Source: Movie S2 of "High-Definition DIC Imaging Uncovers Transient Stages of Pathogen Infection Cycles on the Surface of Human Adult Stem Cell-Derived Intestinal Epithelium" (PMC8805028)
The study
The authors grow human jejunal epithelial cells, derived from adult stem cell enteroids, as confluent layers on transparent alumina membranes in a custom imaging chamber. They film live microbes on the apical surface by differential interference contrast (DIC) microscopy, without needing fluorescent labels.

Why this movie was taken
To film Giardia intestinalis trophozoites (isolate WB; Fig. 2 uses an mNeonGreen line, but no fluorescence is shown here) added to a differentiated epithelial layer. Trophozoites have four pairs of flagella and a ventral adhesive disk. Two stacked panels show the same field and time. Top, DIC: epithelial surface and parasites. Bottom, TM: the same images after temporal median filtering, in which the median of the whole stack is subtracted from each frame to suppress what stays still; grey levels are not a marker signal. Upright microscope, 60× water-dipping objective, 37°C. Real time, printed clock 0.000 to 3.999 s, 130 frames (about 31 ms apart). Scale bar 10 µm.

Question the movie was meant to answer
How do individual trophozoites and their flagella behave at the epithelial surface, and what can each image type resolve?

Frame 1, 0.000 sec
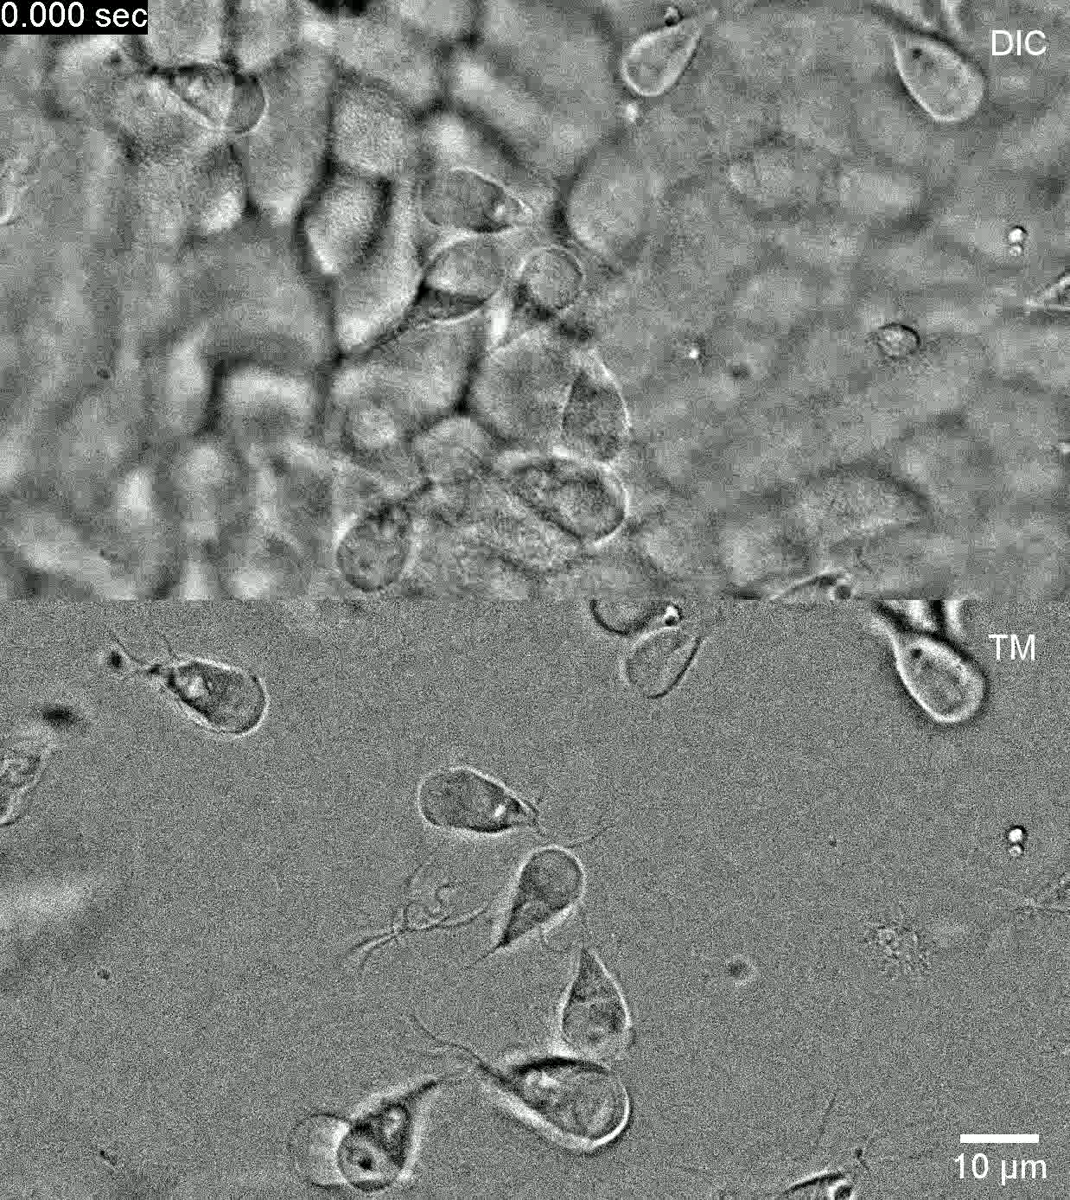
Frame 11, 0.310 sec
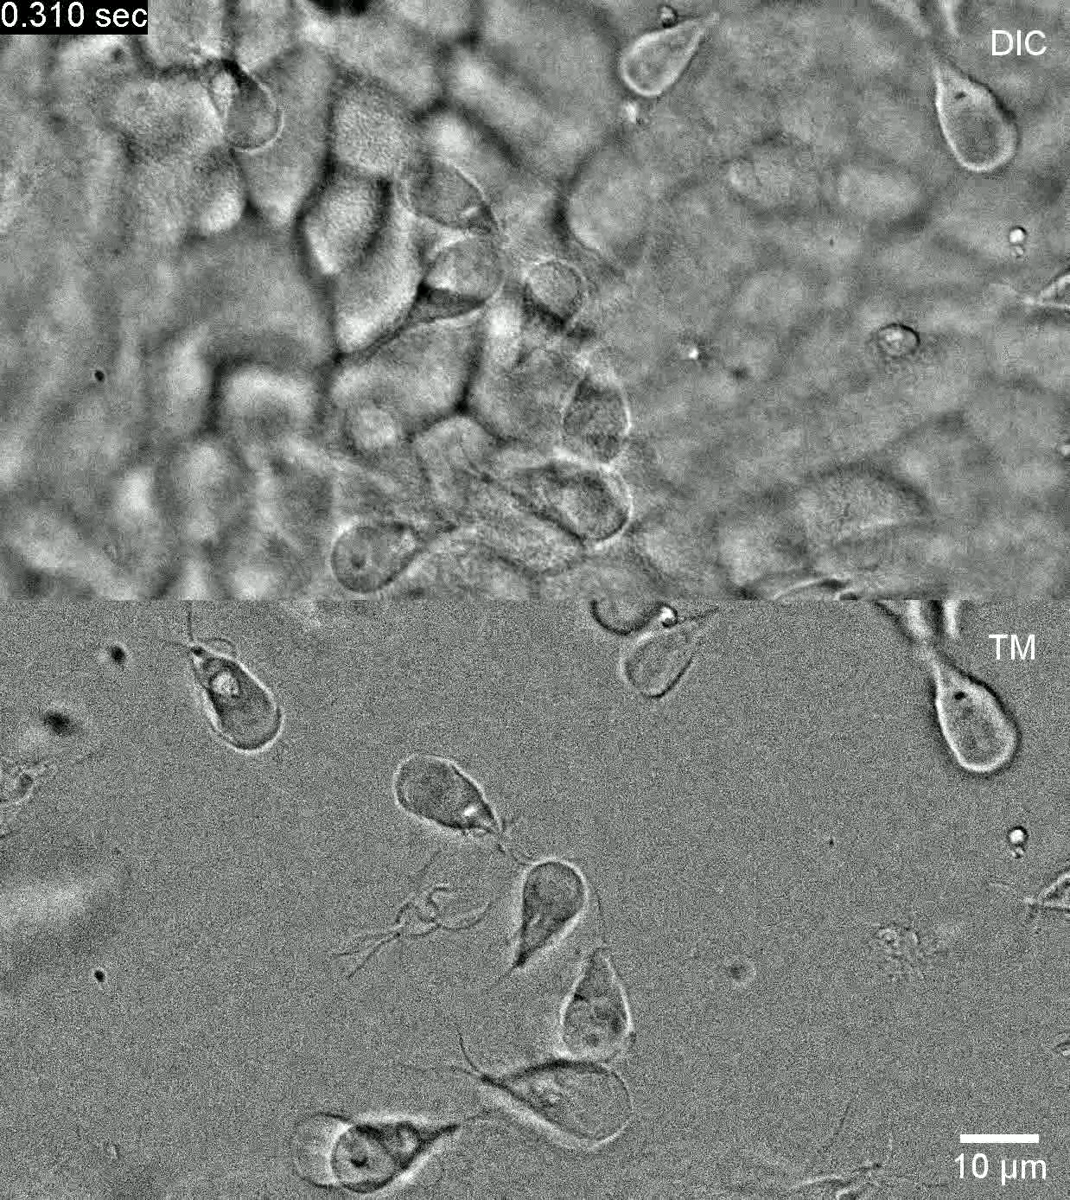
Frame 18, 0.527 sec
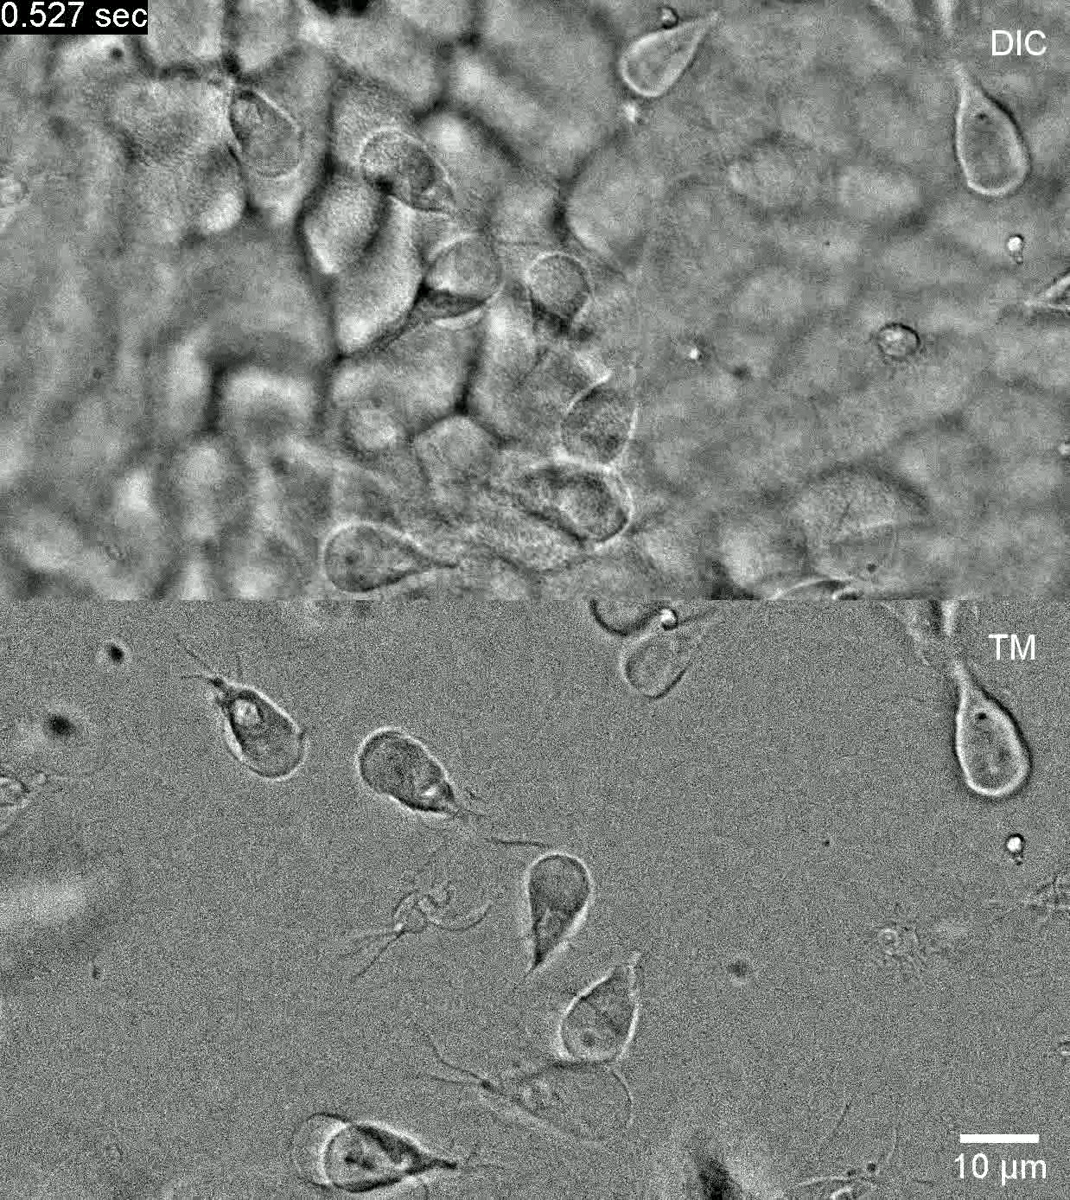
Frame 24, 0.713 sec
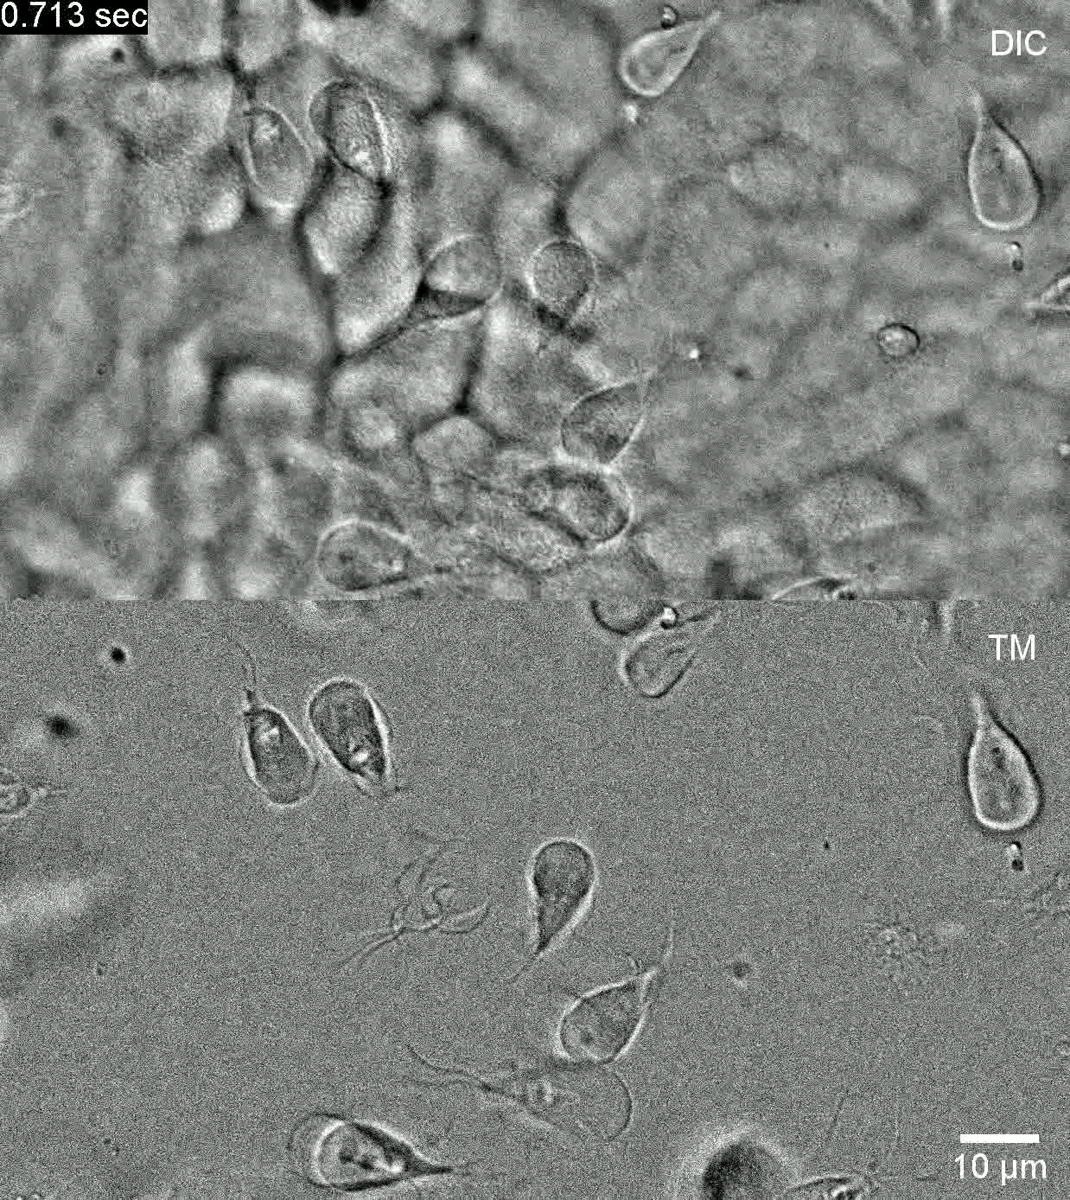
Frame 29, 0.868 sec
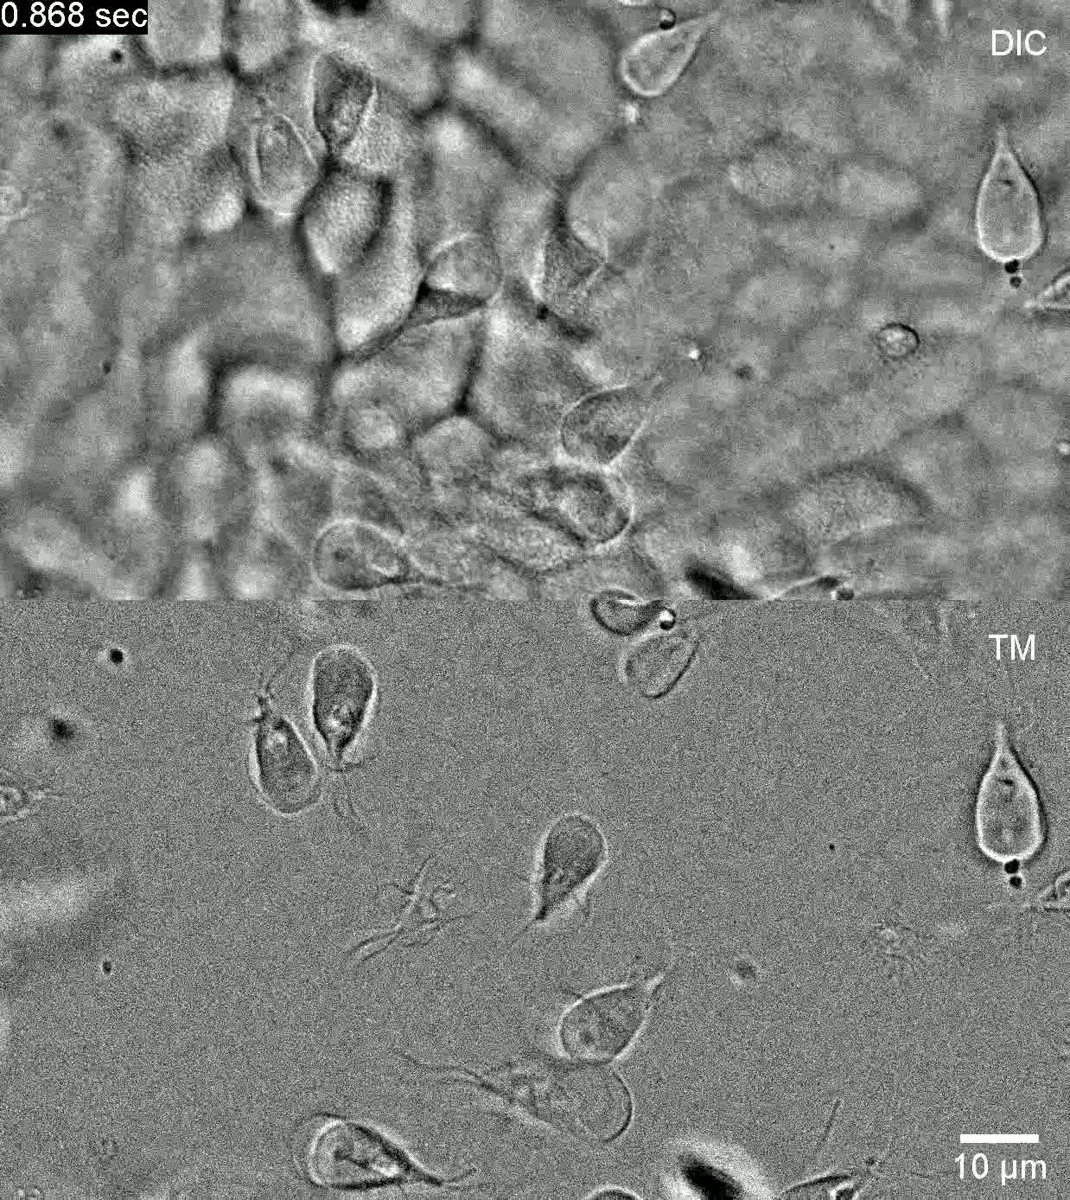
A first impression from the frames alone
Free swimmers all loop the same way round, clockwise in the displayed view. Stepwise turns in the notes add up to one sense. Over the flatter epithelium, the swimmer heads down, then left, up, right and again down-right: nearly a full turn on a loop roughly 30 µm across. The upper parted cell heads left, up, right, down, left and up again, more than one turn. The lower parted cell goes from right-down through down and left to up-left, about half a turn or more. These headings are read from broad end versus tail in the sheets. The cell from the mosaic's margin is an exception, drifting slightly the other way while being pushed. Nearby small particles barely move, so a shared swirling flow is unlikely. A common handedness would suggest chirality in the cell (the ventral disk is known to be a spiral, asymmetric array), asymmetric flagellar drive, or wall hydrodynamics with one face down; this is inference. Circling would keep parasites over one patch of epithelium and make re-encounters likely. The sample is only a few cells, and the image may be mirrored.

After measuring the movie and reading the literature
Clockwise loops here, but no species-wide handedness
In this four-second film three of four swimming gut parasites turn clockwise and one turns the other way, and the authors' own measurement over their manually tracked parasites found no preferred direction.

What could not be tested comes first. There is no other Giardia movie, no glass or mutant control, no measured flow, and no certain image handedness. The film does not reliably show which face of a parasite is down. The proposed causes of a common turning sense are therefore untested, and the one test that reaches the population, the authors' own, came out against it.

Giardia trophozoites swim broad end first, so turning can be read from the tail-to-head axis. The loops are real. The cell over the flatter epithelium turns 349 degrees clockwise on a loop about 33 µm wide. The upper parted cell turns 436 degrees clockwise and the lower one 145. The turning is not perfectly steady: the first cell nearly stops turning around frames 66 to 85, and the second stalls while beside another cell. Stage drift is 0.1 pixel. Two nearly stationary cells also pivot clockwise, by 108 and 72 degrees, which is visible in unfiltered DIC.

"All" is wrong. The cell at the mosaic margin turns 65 degrees counterclockwise, about 35 of them before the other cell's body touches it, although trailing flagella lie near it early on. The count is three of four swimmers, or five of six turning cells, in one field. That is compatible with chance (sign test 0.22; sign-flip test 0.06), and cells that touch are not independent.

The source paper reports circular, revisiting swimming as a main result. Over its manual Giardia tracks the mean turn is 0.41 degrees per 15 µm, spread to both sides, with no net tendency. The same analysis finds a clockwise bias in Salmonella. In Movie S1 I found five of six bacterial tracks clockwise, two of them nearly straight, which only weakly suggests an unmirrored display.

Some evidence goes against my reading. The only arrowed track, in Fig. 4B, turns clockwise throughout, and the curved examples in Fig. 2C bend that way too. The published metric divides angle by distance, so pauses may add noise (inference). A private turning sense per cell, or a blurred modest bias, is not excluded.

The best-supported account is that cells circle and this short field held mostly clockwise ones, with contacts perhaps adding to some turns. That circling keeps parasites over one patch is already the authors' conclusion. The finding describes three cells correctly; it is not evidence of a common handedness.

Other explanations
1. Common CW chirality of Giardia near surfaces. For: 5 of 6 cells, Fig. 4B, Fig. 2C examples. Against: D turns CCW; Fig. S2F has net zero with bars on both sides, while the same analysis detects CW Salmonella, 14.68 deg/15 µm. About 10%.
2. Shared swirling flow, or stage drift. Against: drift 0.1 px, D opposite, rates differ between cells. Flow itself was not measured with tracer particles. Under 3%.
3. Contact steering (A meets debris; B meets C then D; E touches its neighbour). For: contacts are visible, and B stalls beside D. Against as sole cause: A and B also turn between contacts. Contributes to part of the turning, about 20%; overlaps with the main reading.
4. Filter or segmentation artefact. Against: hand and automatic headings both show turning and the E and F pivots are in raw DIC. For: the automatic tracker did fail on A early and on B and F. Under 2%.
5. Mirrored display. It would reverse the sense but not the consistency. S1 Salmonella weakly argues against it (six tracks, shared optical path assumed); true handedness is not established.

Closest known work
Nearest, opened: PMC8805028 (source paper). Same: Giardia circling on the same epithelium, revisiting a patch, and a direct test of turn sense, with no net preference. Left as new: only the per-cell signed turns in this movie (5 of 6 CW), which do not establish a bias. PMC3150270 (opened at passages): skimming and flagella on glass; beat changes go with directional change; no turn-sense statistic in the passages seen. PMC9089883 (opened at passages): flange and attachment; no turn sense seen. PMC5308837 (abstract opening only): trypanosome chirality; different organism. PMC4438609 (abstract only): E. coli circles whose sense depends on the surface. Lenaghan 2011, PMC3161553, is not in the open collection, so it was not tested.

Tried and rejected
First automatic heading pass misplaced arrows on merged cells. A second script returned nothing. The faster version worked for C, D and E but failed for A early, B midway and F, so hand-marked axes were used for those three (my readings, error of several degrees). First Salmonella tracker was noise-dominated (80 detections a frame) and was replaced (6 a frame). Could not be run: other Giardia movies, glass or far-from-surface cells, mutants, tracer flow, and reliable scoring of tail bending or of the face turned down; Fig. 2D tracks carry no arrows, so their sense could not be counted.

